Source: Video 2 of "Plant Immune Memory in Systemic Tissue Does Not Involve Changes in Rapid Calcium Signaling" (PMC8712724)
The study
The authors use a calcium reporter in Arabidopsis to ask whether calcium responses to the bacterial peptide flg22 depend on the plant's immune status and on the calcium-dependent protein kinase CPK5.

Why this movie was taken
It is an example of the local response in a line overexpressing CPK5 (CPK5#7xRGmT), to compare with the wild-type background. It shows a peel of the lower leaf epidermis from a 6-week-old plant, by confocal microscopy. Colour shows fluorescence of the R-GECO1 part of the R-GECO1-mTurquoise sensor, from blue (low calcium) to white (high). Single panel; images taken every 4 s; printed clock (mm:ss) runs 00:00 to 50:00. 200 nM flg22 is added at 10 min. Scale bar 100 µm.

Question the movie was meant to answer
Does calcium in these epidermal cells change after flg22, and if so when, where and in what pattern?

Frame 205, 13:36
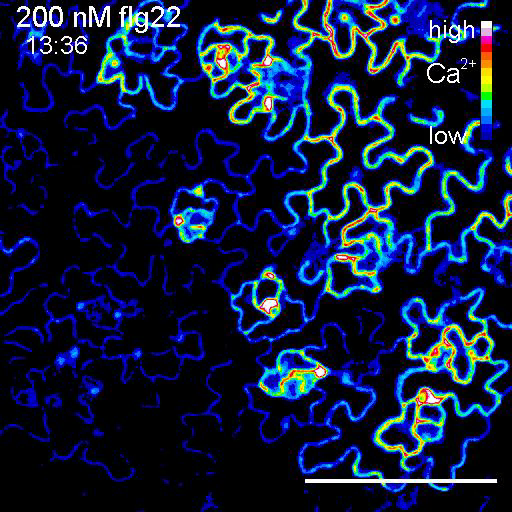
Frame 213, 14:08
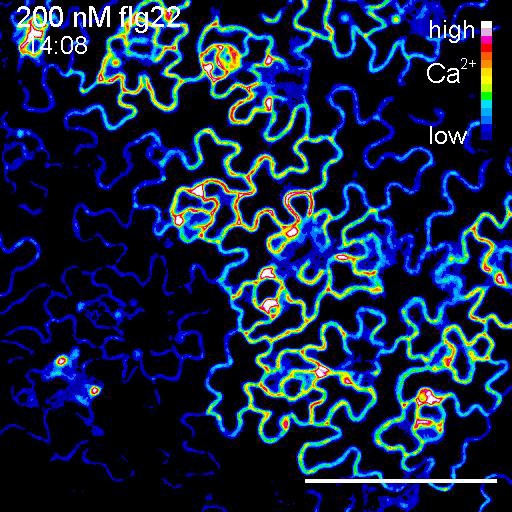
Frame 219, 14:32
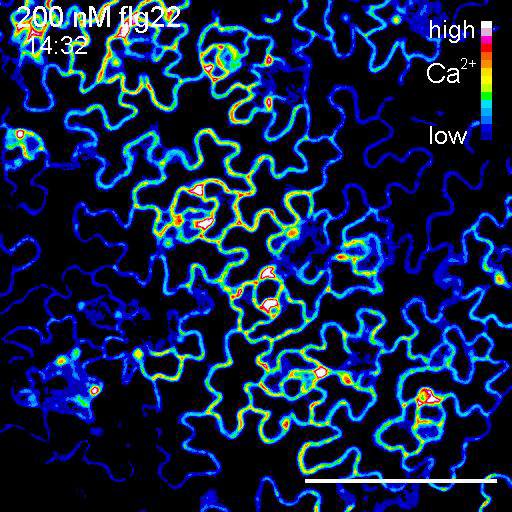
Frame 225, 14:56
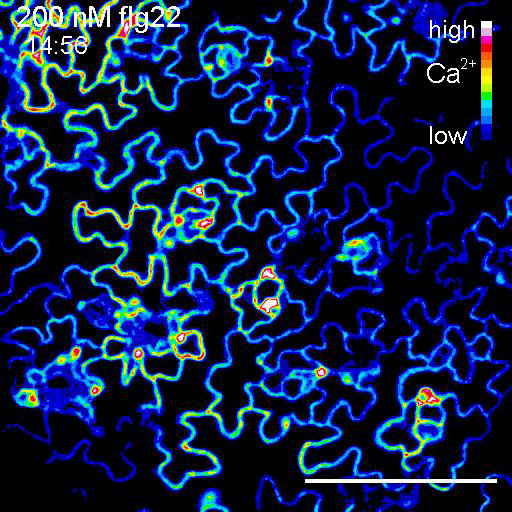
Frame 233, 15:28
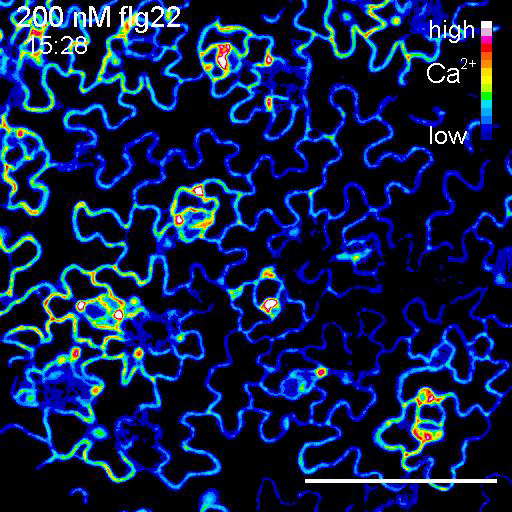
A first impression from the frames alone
The left-right order reverses after a weak extra cycle on the right; both halves then share one interval with a fixed lag. From the noted peaks, the right fires near 13:28, 16:00, 19:00 (weak), 24:40 and 31:00, while the left fires near 15:00, 18:10-18:50, 23:20 and 29:40. The right therefore fits in one extra, poorly developed cycle. The claim that the left now leads depends on how cycles are paired: the left's third peak is 80 s ahead of the right's fourth, or more than 4 min behind its weak third. Afterwards both halves show an interval of about 6 min 20 s and keep the 80 s offset. This is what a partly failed cycle followed by phase locking of two coupled oscillator groups would look like. Two uncoupled groups slowing alike would give the same result, and only one late interval per side is available.

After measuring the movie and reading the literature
Late leaf calcium pulses reverse their side-to-side order
In one recording of leaf skin given a bacterial peptide, two calcium pulses crossed from right to left, but in the third pulse, and less cleanly the fourth, the left cells peaked first.

First, what could not be shown. This is one recording; neither other movie can repeat it. Cell coupling cannot be tested here, and the one late interval cannot show phase locking.

The order reversal is real in this recording. After flg22 the first two calcium pulses run right to left: median peaks 14.0 and 16.8 min on the right, 15.1 and 18.3 min on the left. The third has the opposite order, 23.3 min left and 24.8 min right, with 24 of 25 right cells and 16 of 18 left cells on the expected side of the midpoint. The fourth follows suit less cleanly: 29.8 v 31.2 min, 18 of 25 and 14 of 18 cells. The result survives unmixing, a window-free peak search, half-rise timing and measures that bypass the colour scale.

The rest of the first reader's account needs narrowing. The weak 19-minute peak occurs in 6 of 8 upper-right cells, 0 of 17 lower-right and 0 of 18 left cells; unmixed traces give 6, 2 and 1. Right-hand cells with and without it reach the next pulse together, so a failed cycle does not explain why the right is late. What the right shares is a long second interval, above 6.6 min in 24 of 25 cells against 1 of 18 on the left.

The equal late interval is confirmed as a median (6.27 min each) and the group lag stays near 1.4 min. Individual lags do not stay fixed. From wave 3 to 4 the lag between nearby cells correlates at 0.40 on the left and -0.14 on the right; from wave 1 to 2 it was 0.64 and 0.62. Neighbours look alike in perimeter traces, but those share walls; unmixed, the late similarity is significant only for the left in wave 3 and the right in wave 4.

My preferred reading, about 50%, is that the first sweep records peptide arrival, which the authors call variable, and that two cell groups later restart separately. Cause is inferred. Left calcium falls less before restarting, but that relation reverses within the right side. Left tiles also show some left-to-right gradient in waves 3 and 4, while right tiles show none, so a one-sided wave is not excluded.

The paper mentions local synchronization and waves but plots only the whole field and upper-left corner. Changing wave origin and direction is described in moss; this is a new case of a known kind.

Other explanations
1. First reader: partly failed right-hand cycle, then phase locking, about 12%. For: 6/8 upper-right cells have the weak peak; late medians match. Against: 17/17 lower-right perimeter traces lack it (15/17 unmixed) and are equally late; near-pair lags on the right do not persist from wave 3 to 4 (r -0.14). One late interval cannot show locking.

2. Uncoupled cells slowing alike, neighbours similar through shared exposure, development or shared wall pixels, about 23%. For: equal intervals; unmixed neighbour similarity is inconsistent at late waves. Against: slowing alike preserves order, so it still needs the 2.8 min difference in second interval, long in 24/25 right cells and 1/18 left cells.

3. One coupled wave travelling left to right in waves 3 and 4, about 12%. For: whole-field +0.69 and +0.68 min per 100 µm; left tiles as above. Against: right tiles show none (+0.13 [-0.26, 0.45]; -0.34 [-0.99, 0.24]) and the upper right leans the other way in wave 3 (-0.45 [-0.78, 0.07]).

4. Artefact of display, focus, drift or cycle pairing, under 5%. Reversal survives LUT-free measures, drift is small, and the window-free peak gives the same order. Cycle numbering stays ambiguous for the upper-right cells.

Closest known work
Nearest: PMC12944216 (opened by keyword), chitin-evoked calcium oscillations in moss. Same: wave-initiation site and propagation direction were not static during stimulation. Differs: moss filaments, shorter waves, adjacent ROIs not synchronous. Left as new: reversal between two groups of pavement cells in an Arabidopsis epidermis, in one recording.

PMC8712724 (opened, source): same movie; longer intervals, local synchronization, local waves; not the reversal or the upper-right extra peak.

PMC5317010 (opened by keyword): repeated intercellular waves in Drosophila wing discs, with domain borders and origins varying from disc to disc. Animal gap-junction tissue.

PMC9586480 (opened by keyword): plant calcium waves by amino-acid diffusion and bulk flow; bears on the first sweep only.

Keinath et al. 2015, cited by the source for flg22 oscillations in small regions, was not found in the search and not read.

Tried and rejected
Display scaling, neighbour mixing at shared walls (unmixing), drift and search windows (window-free peak) do not explain the reversal. Extra peak as cause of the late right phase: rejected. Amplitude of wave 1 or 2 as cause: weak (rho 0.34, 0.13). Trough depth: fails within the right side. Fifth wave at 33-38 min: too scattered to extend the lag test. Left-to-right wave: not supported on the right. Neighbour similarity as evidence of coupling: inconsistent once neighbours are unmixed. Only the compressed R-GECO1 display was available, without the mTurquoise ratio.

